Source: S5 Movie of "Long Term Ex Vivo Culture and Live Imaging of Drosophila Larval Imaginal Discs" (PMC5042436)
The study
The authors dissect imaginal discs from Drosophila larvae, hold them in low-gelling agarose under an insulin-rich culture medium, and film them on a confocal microscope at 25°C, to test how far the discs behave in the dish as they do in the larva.

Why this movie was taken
It is part of the tests on the eye-antennal disc. One disc from a third-instar larva (early third instar in the caption, mid in the text) expresses Sqh-GFP, the non-muscle myosin light chain fused to GFP (green), which marks cell contours. No drug or other treatment is mentioned. Single panel. The printed clock (hr:min:sec) runs from 0:00:00 to about 14:40; with 89 frames this is about 10 min per frame (interval inferred). Scale bar 30 µm. The eye disc contains a morphogenetic furrow; photoreceptor neurons appear posterior to it. The frames carry no structure labels.

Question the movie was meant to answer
What, if anything, happens to the morphogenetic furrow and the surrounding tissue in a disc kept in culture?

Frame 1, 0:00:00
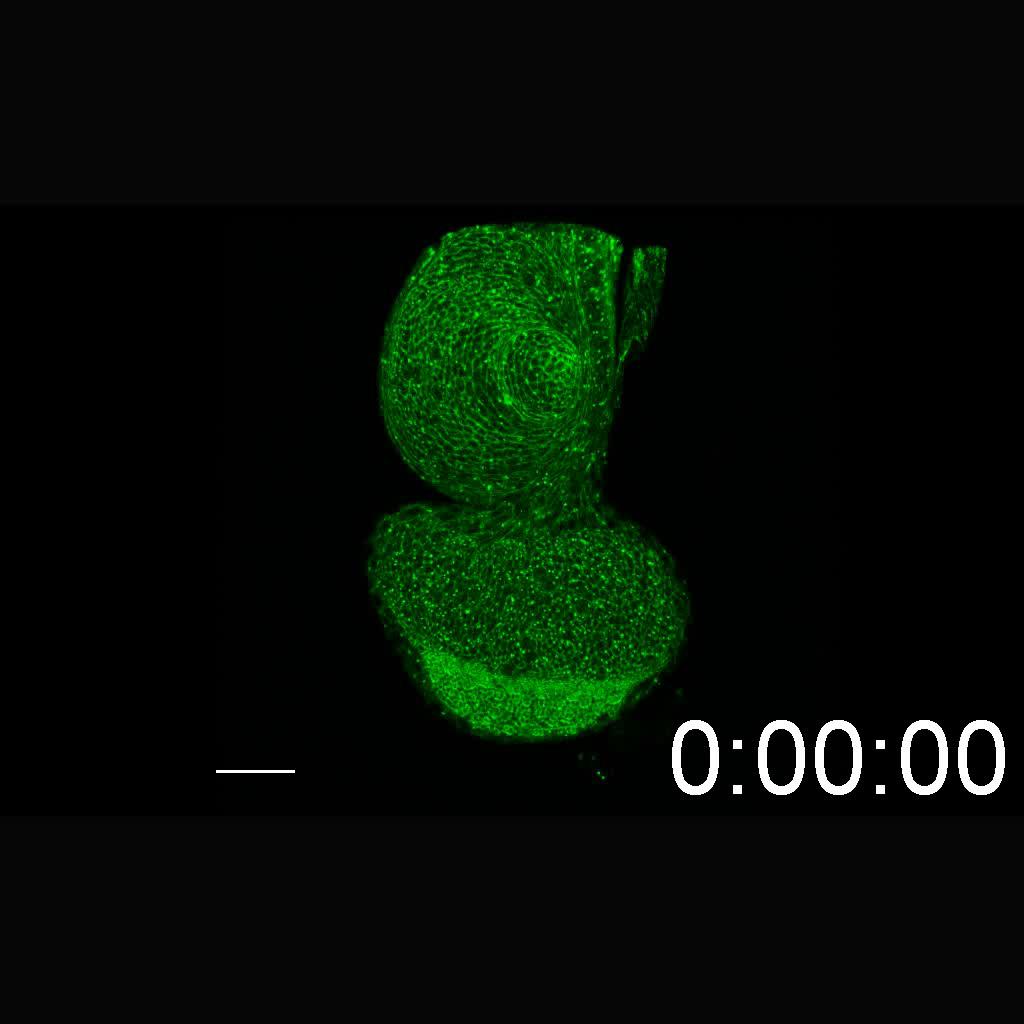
This is an eye-antennal disc, an epithelial sac that will form the adult eye, antenna and surrounding head cuticle. The antennal part is recognisable by cells arranged in concentric rings around the future distal tip, and a narrow neck joins it to the eye part. In the eye part, differentiation starts at the posterior margin, the end farthest from the antenna, and sweeps forward. From other work, differentiating cells secrete Hedgehog, which with Dpp drives cells just ahead to arrest in G1, constrict their apices through actomyosin and shorten, making the furrow. Photoreceptor clusters then assemble behind it, so the furrow advances as each row of cells recruits the next, without the cells themselves migrating.

Sqh-GFP shows where myosin sits, along cell contours. Here it is dense in a posterior crescent whose sharp front edge probably marks the furrow, with small ring-like cell groups behind it that may be young ommatidial clusters. The crescent is only about 25 µm deep, so patterning has begun but most of the eye field is still ahead of it. That anterior field has weaker outlines and scattered myosin dots, perhaps apical foci or remnants of division. The test is whether this relay keeps running without the larva's own hormones and circulation.

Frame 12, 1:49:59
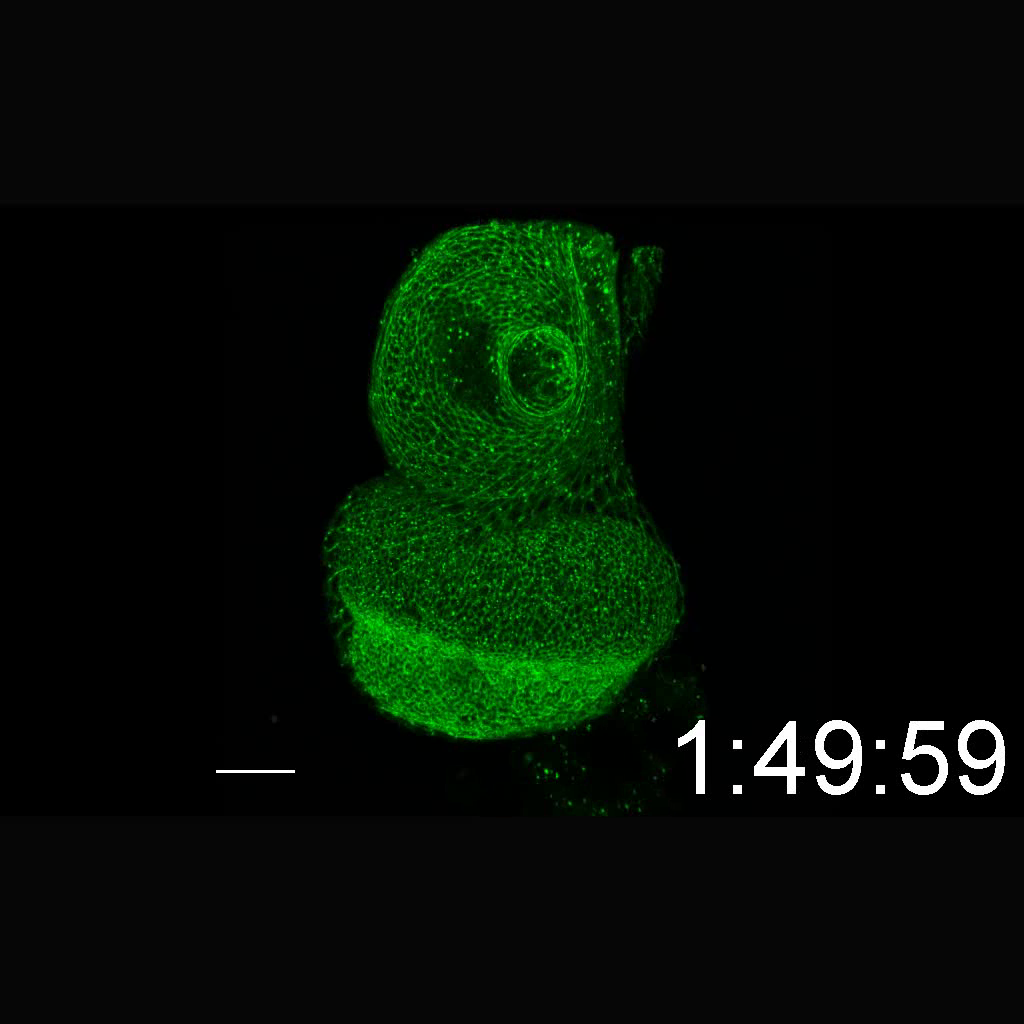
The eye part is flattening or rolling, and this carries the furrow forward with its tissue. The front moves about 7 to 8 µm toward the antenna, most of it in the first seventy minutes. Cells in the field ahead travel 8 to 10 µm the same way, while cells about 15 µm behind the front travel only about 2 µm. The front therefore does not overtake anterior cells here. The myosin-dense crescent deepens along its middle from about 25 to 33 µm mainly because the tissue behind the furrow spreads and more posterior epithelium comes into view. The crescent also lengthens and the eye part broadens to one side. Some recruitment could be hidden under this movement, but nothing here shows it.

Ahead of the furrow, myosin dots give way to clearer cell outlines, either because apical myosin is redistributing or because the imaged plane now cuts cells at another depth. In the antennal part, the cells at the centre of the rings drop out of view between about 0:40 and 1:20, leaving a sharp circular contour around a dim centre. This is probably a fold whose floor lies out of focus, perhaps early folding of the antennal segments. Cells in the neck look stretched, consistent with the two parts shifting against each other.

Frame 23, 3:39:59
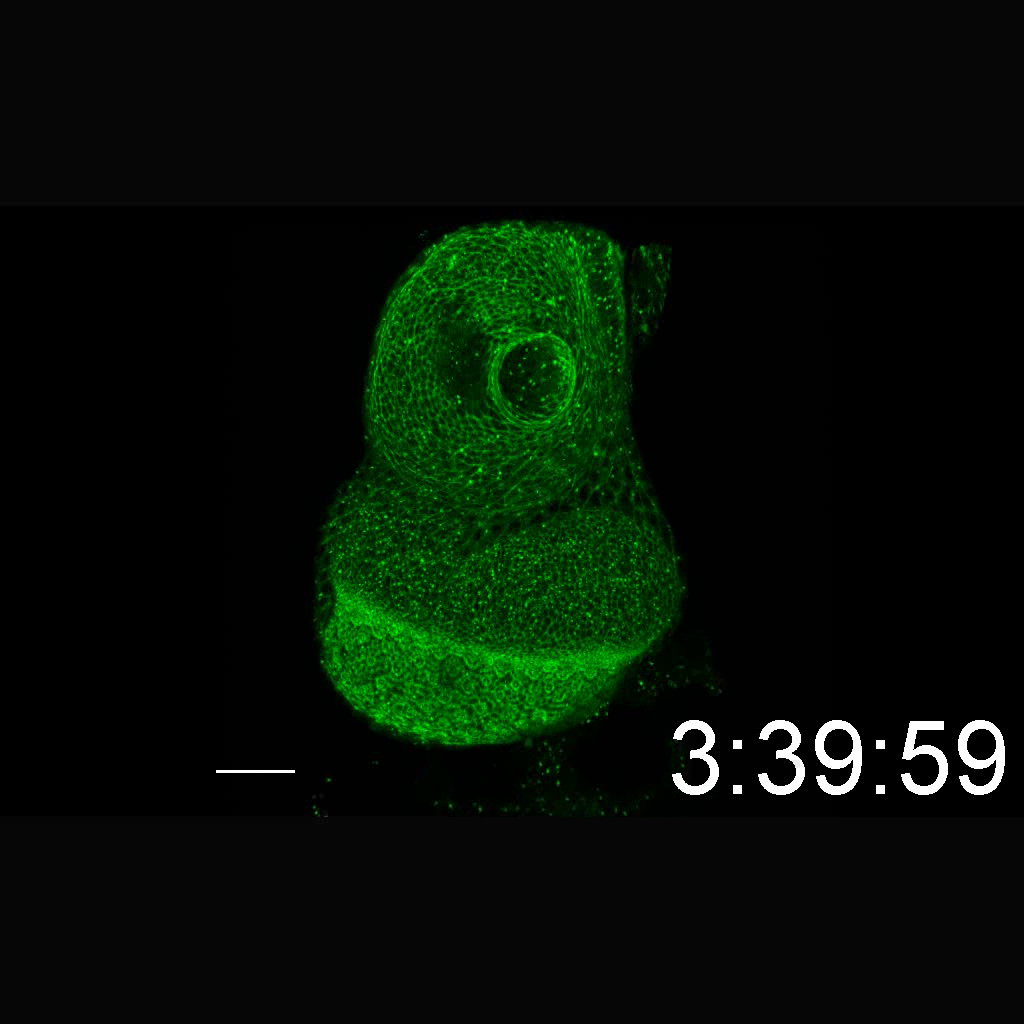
Ommatidial assembly is probably progressing behind the furrow: the coarse myosin texture there resolves into many small rings and arcs, with a scalloped row immediately behind the front. From other work, cells leaving the furrow gather into arcs that close into photoreceptor preclusters, with myosin helping to shape them. Sqh-GFP cannot show neuronal fate, so calling these preclusters is an inference.

The furrow itself narrows into a smoother, continuous myosin line, as expected if apical constriction is now better aligned across the field. It advances only a few micrometres while the crescent deepens by a similar amount and bulges sideways and backward, so tissue spreading or tilt still accounts for part of the gain.

Ahead of it, myosin dots strengthen and then become finer again, so the earlier shift to outlines was not a lasting step; pulsing or imaging depth could explain it. The circular antennal fold widens slightly and becomes rounder, while the cleft toward the eye part shallows on one side, indicating continued reshaping.

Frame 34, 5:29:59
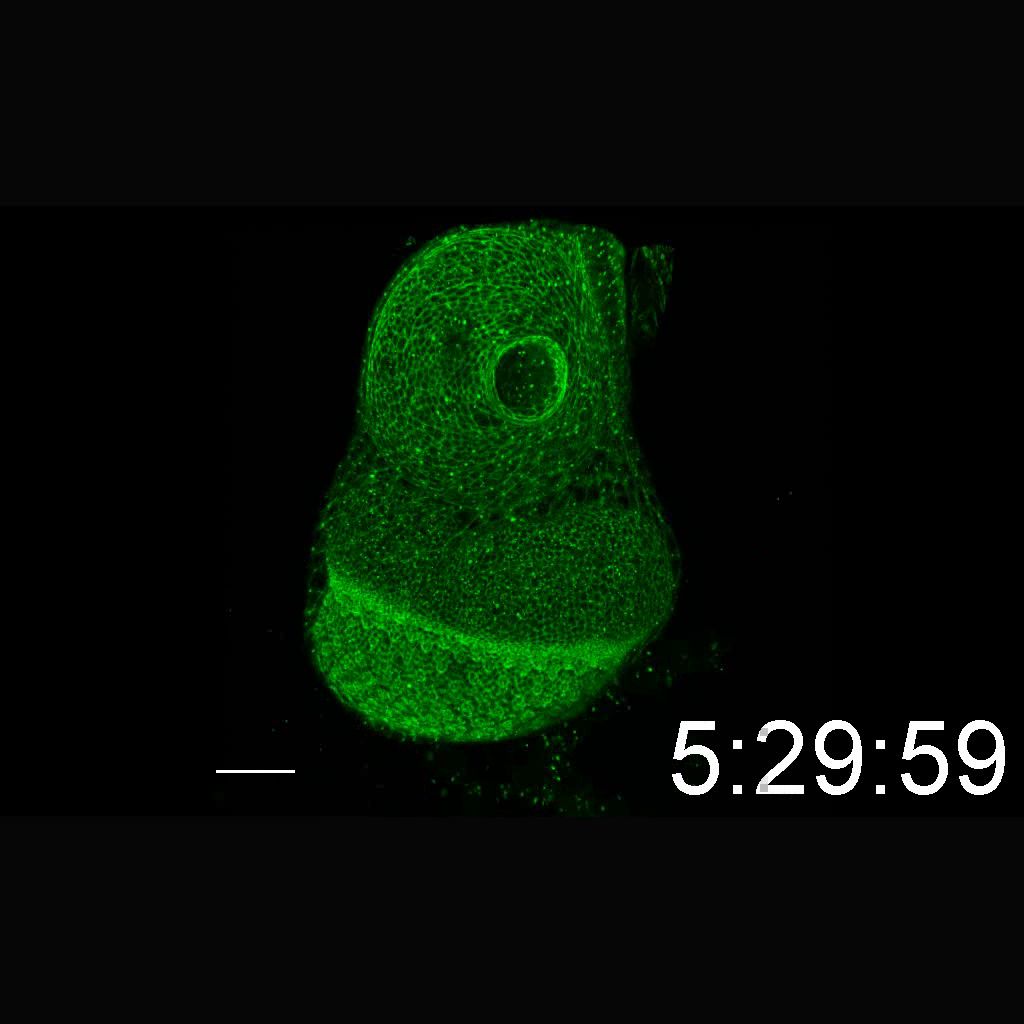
The furrow now moves through the tissue, though slowly. Its front advances about 4 µm in the middle of the eye part while cells just ahead of it move about 2 µm the same way, so roughly half of the advance, about 2 µm, is a true gain on the anterior field. That is less than one cell diameter (about 3 µm), recruited in nearly two hours. The rest is tissue being carried or tilted forward, although the antennal part and posterior margin barely shift. From other work, a new ommatidial row forms every 35 to 150 minutes depending on position in the field (PMC10117938), so this is well below the pace in the larva.

Behind the front, the scalloped row persists and ring-like groups look more distinct, supporting continued cluster assembly. Ahead of it, myosin dots again give way to fine outlines, in line with a reversible shift in myosin or focus.

The antennal circle narrows by a few micrometres, reversing its earlier widening, and cell outlines fill the dim patch beside it. Probably the epithelium there is flattening into the imaged depth as the fold tightens, while the cleft at the neck keeps smoothing out.

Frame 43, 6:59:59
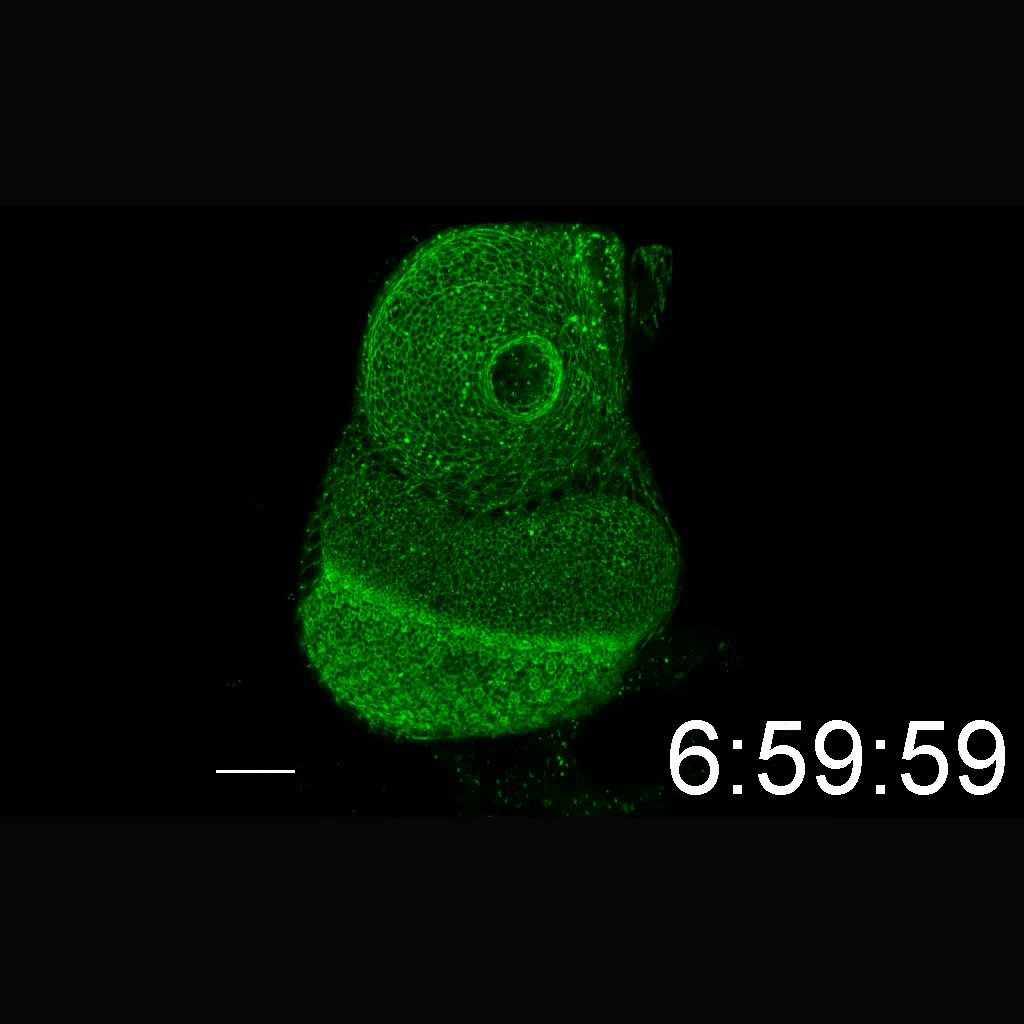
The clusters left behind the furrow are taking clearer shape, while the furrow itself recruits very little. Its front moves about 3 to 4 µm toward the antenna, but cells just ahead of it move almost as far, leaving a gain on the anterior field of only about 0.5 µm. Most of this advance is therefore the eye epithelium sliding or tilting forward, even though the rear margin barely shifts. The patterned zone deepens mainly because tissue behind the front spreads. The eye part also bulges a few micrometres at one side.

Behind the front, more of the myosin forms closed rings around small cell groups, spaced fairly regularly, supporting the reading of maturing ommatidial clusters. The furrow's myosin line looks broader and stands out less, perhaps because constriction is less tightly aligned or the groove has changed depth.

The cleft at the neck is now sharper, with dark gaps beneath the rounded anterior edge of the eye field, so the earlier smoothing did not last. In the antennal part, cell outlines replace the dim patch and the circular fold narrows by another one to two micrometres, so the fold is still tightening while the surrounding epithelium flattens.

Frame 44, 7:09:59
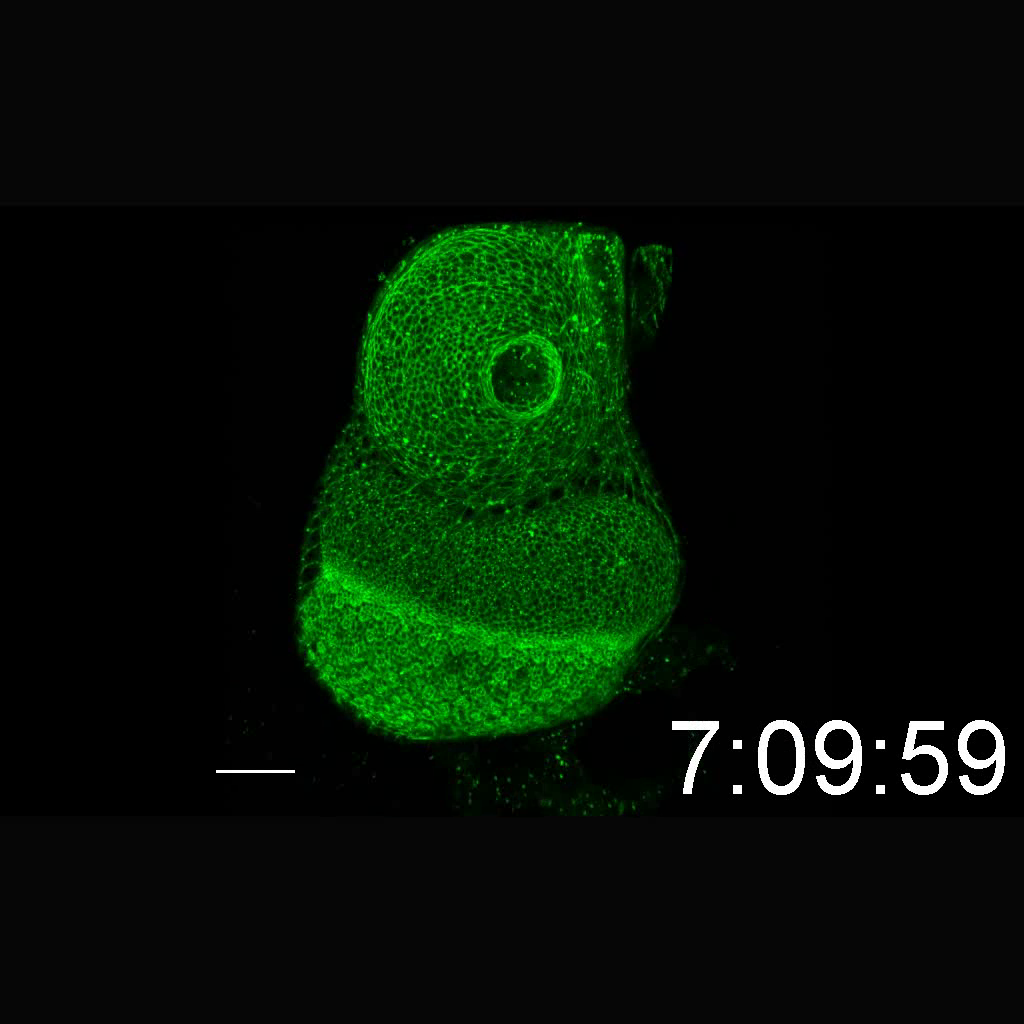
The disc's patterning has not visibly moved on in these ten minutes. The furrow front, the disc margin and the circular antennal fold all hold their positions, as expected when the front moves only a few micrometres in over an hour.

Sqh-GFP becomes brighter and crisper in the antenna, neck and eye, continuing a rise that had begun in the previous ten minutes. The increase is about 16 to 20 percent in every region, including the detached tissue fragment beside the antenna. So even and widespread a change more likely comes from imaging depth or detection than from a surge of myosin, although its steadiness does not fit a single abrupt refocusing. It also weakens the earlier suggestion that myosin pulsing turns dots into outlines ahead of the furrow, since that same switch recurs here along with the sharper signal.

The clearer view does show an intact epithelium after seven hours. Anterior cells form a continuous polygonal mesh whose outlines become smaller and tighter toward the furrow, consistent with apical constriction. Behind it, closed myosin rings remain spaced among less organised cells, supporting the cluster interpretation without showing that new ones formed.

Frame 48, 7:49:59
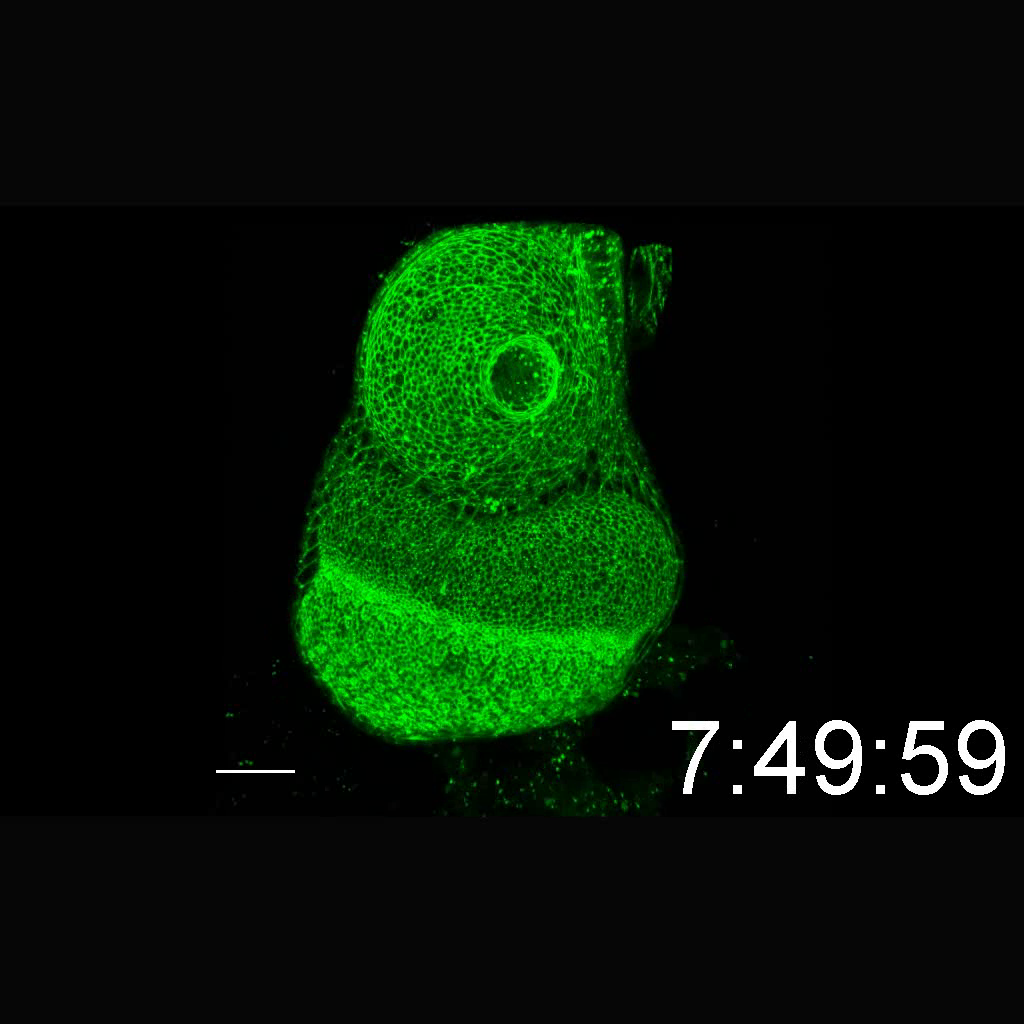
The furrow is carried forward with its tissue rather than moving through it. Its front shifts about 2 µm toward the antenna in forty minutes, but cells just ahead of it move 1.5 to 2 µm too, so any gain on the anterior field is below half a micrometre. The antennal fold and neck barely shift, so this is movement within the eye part and not drift of the whole disc. Cells at the leading edge have small, tightly packed outlines that grade into the larger mesh ahead, so the constricted state is maintained even though few or no new cells join it. Closed myosin rings persist behind the front, but no new row can be made out.

Sqh-GFP brightens by about a third or more in every region, even in the separate tissue fragment beside the antenna. That favours changing detection or depth over a furrow-specific rise in myosin, although slow reporter build-up is possible. In the anterior field, scattered larger, rounder outlines may be cells rounding up for mitosis, but I cannot follow one through division. A bright clump appears in the neck and persists, perhaps cell debris or an attached blood cell.

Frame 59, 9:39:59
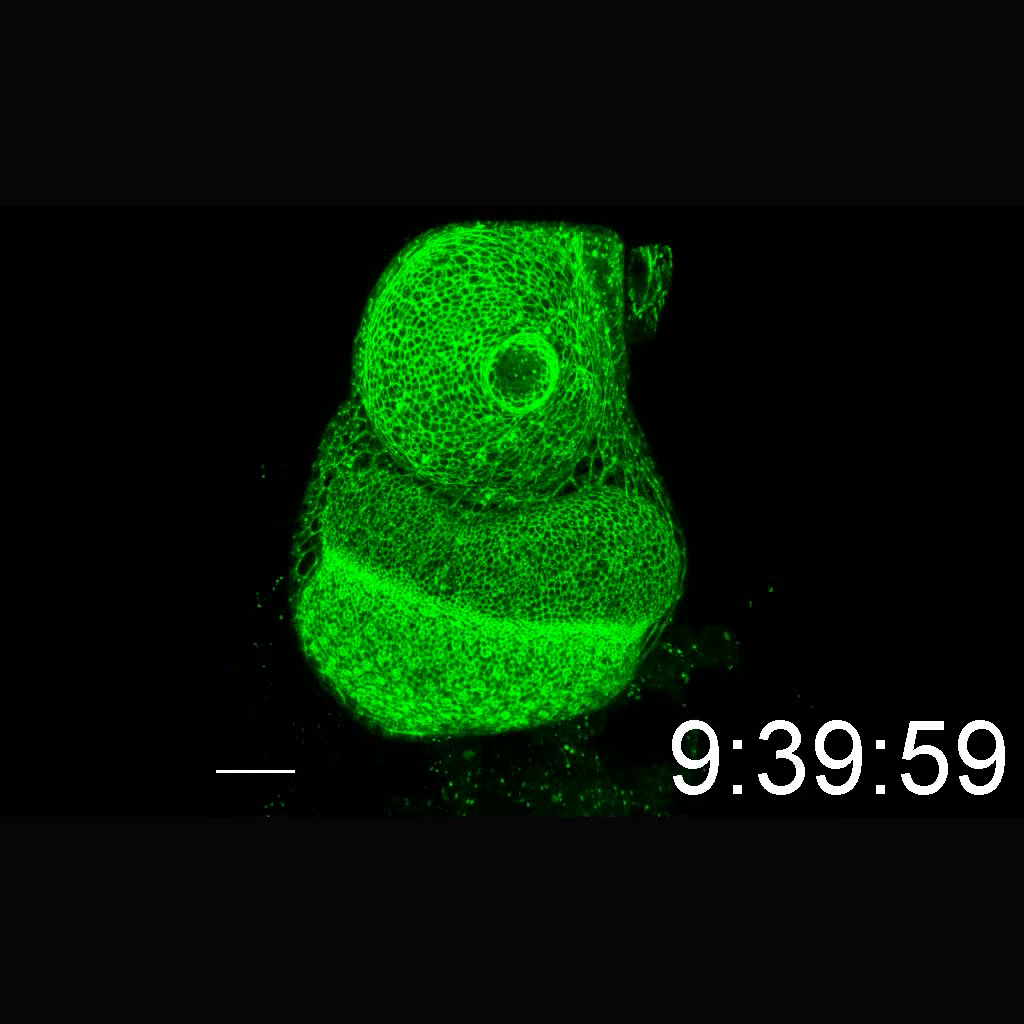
The relay is close to a standstill, although the furrow band still shifts within the disc. Its front moves 3 to 4 µm toward the antenna in nearly two hours, and individual cells just ahead of it move about 3.3 to 3.7 µm the same way, so recruitment of anterior cells accounts for no more than about half a micrometre. The posterior margin follows by only about 1 µm, so the patterned zone deepens chiefly by spreading of the cells already in it. In the larva the same time would usually add about one ommatidial row.

The myosin band stays continuous from margin to margin, so constriction still appears coordinated across the field. Just behind it, the rings of the scalloped row begin to lose their outlines and blend into a fine mesh, while rings farther back remain. Growing brightness makes this hard to judge; the signal rises elsewhere too, so it is not specific evidence of greater contractility.

At the neck and eye margin, gaps outlined by myosin open between long strands. These are probably broad, thin marginal or peripodial cells being stretched as the two parts deform, although a change in depth could also expose them.

